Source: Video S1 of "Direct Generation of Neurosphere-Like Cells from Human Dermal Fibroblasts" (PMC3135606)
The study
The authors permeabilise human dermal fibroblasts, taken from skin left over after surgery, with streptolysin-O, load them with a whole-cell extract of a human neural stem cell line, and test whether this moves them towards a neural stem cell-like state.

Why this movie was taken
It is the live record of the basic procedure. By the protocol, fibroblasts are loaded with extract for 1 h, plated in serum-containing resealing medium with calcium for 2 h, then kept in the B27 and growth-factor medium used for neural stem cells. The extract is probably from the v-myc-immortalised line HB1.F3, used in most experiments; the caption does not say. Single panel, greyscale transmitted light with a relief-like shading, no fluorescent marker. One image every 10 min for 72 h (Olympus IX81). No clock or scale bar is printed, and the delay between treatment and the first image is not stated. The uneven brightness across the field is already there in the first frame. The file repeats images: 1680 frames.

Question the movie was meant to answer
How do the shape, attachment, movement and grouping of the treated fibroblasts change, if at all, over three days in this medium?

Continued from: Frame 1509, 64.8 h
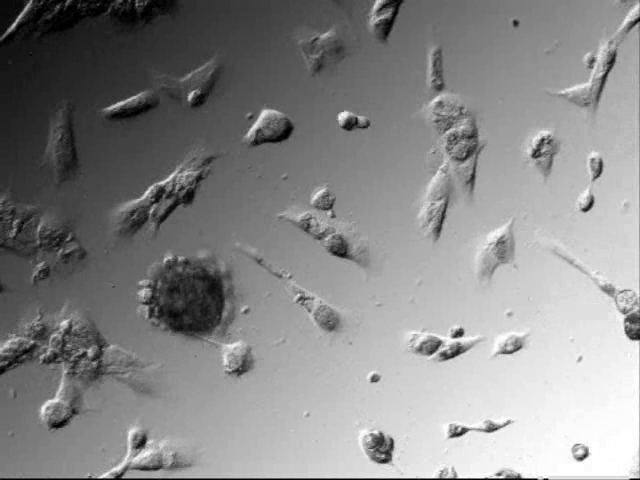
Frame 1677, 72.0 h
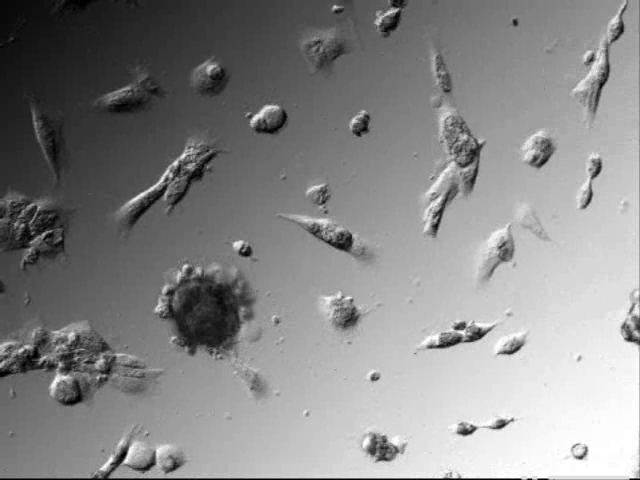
The rounded aggregate ends the movie compact but probably still tethered. Its last companion cell did not crawl off, as I suggested: it flattens by 67.2 h, then becomes a pale fan joined by beaded strands, probably failing membrane tethers. A smooth, pale globe beside them could be a bleb or swollen cell. The dark core does not enlarge over these hours, so there is no sign of growth by division inside it.

Stretched processes also fail. The granular cell's long process parts in one step at about 69.2 h; the cell rounds, and the far piece contracts into a small body. A process beyond the angular cell breaks similarly by 69.6 h, leaving a thin flat piece. This fits actomyosin recoil and argues against stable neurites.

The two-lobed cell becomes one small, irregular body, favouring injury over division. Two smooth, swollen cells that seem to round up by 70.8 h were already a pair at 68.4 h, with a cleft between them, so swelling or injury is likelier than a fresh division.

Over three days, the sheet has become dispersed, mostly fibroblast-like cells and one large anchored aggregate, and the cells now travel far less than at first. Without markers or controls, neither neural identity nor an extract-specific effect follows.

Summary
Dermal fibroblasts stay spread while substrate adhesions balance actomyosin pull; when adhesions fail, stored tension makes cells recoil, and cell-cell contacts decide whether they move as a mass. At 0 h the treated cells form a nearly continuous, tense sheet. It tears within the first 10 minutes; by 4 h it has become cords and clumps, and between 9.8 and 10.2 h the main band collapses into a compact clump. The clump snaps round at 12.6 h as a stretched limb lets go, then fuses with a neighbour and respreads by 18.9 h, shedding cells as it sinks largely out of view. Its upper edge stays visible, and from about 31 h the same mass returns, compact and nearly round by 36.1 h. It loses anchors at about 38.6, 40.0, 40.6, 49.5 and 58.5 h, gains new cell contacts at 42-45 h, and ends probably still tethered.

Meanwhile single cells crawl, stretch, release, round, respread and exchange partners, but less and less. The upper sheet withdraws almost out of view by 64.8 h. Serum withdrawal, pore damage and extract could each have weakened adhesion.

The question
The movie answers the descriptive question clearly, but the causal one not at all. Attachment changes most: the sheet at 0 h has become separate cells and clumps by 13.2 h. Many free cells remain spindle-shaped or flat at 28.2 and 45.9 h; at 72 h several are short, rounded or swollen beside still elongated ones. Movement persists as crawling and sudden recoil but slows steadily: after 56 h the typical hourly displacement is only a quarter to a third of that at 4-8 h. Grouping shifts from sheet to short-lived chains and bundles, plus one large sphere-like aggregate, clear at 45.9 and 72 h but built by contraction and still anchored. Without markers or extract-free and medium-only controls, neural identity and an extract effect remain undetermined. Those controls matter: dermal fibroblast cultures given B27, EGF and FGF on non-adherent plastic can form nestin-positive spheroids without extract [PMC5703604].

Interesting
First, the aggregate arises by sheet collapse and merging, not visibly by growth of one cell, and its projected area does not increase between 36 and 72 h. I am confident of this for the early clump, somewhat less for the later one because most of it lay out of view from about 24 to 31 h. Sphere formation here therefore need not mean self-renewal; human skin myofibroblasts also cluster spontaneously on plastic [PMC5511858]. Mixing differently labelled fibroblasts would test clonality; blebbistatin or a ROCK inhibitor should reduce collapse.

Second, rounded cells bulge from the aggregate, most extensively at 72 h, around a core too thick to see into. They could be weakly attached living cells, dying cells being shed, or large blebs; I cannot choose. Live caspase and membrane-integrity dyes, E-cadherin and N-cadherin staining, and sections would help.

Third, I saw no clear division in 72 h, while several rounded cells respread undivided. Growth arrest in this medium or after pore damage is plausible, with moderate confidence, because cells leave view and 10-minute sampling plus compression may hide divisions; skin myofibroblast spheroids lose the proliferation marker Ki-67 by 72 h without any extract [PMC5511858]. EdU labelling and a histone reporter, comparing extract, mock-permeabilised and untreated cells, would test it.

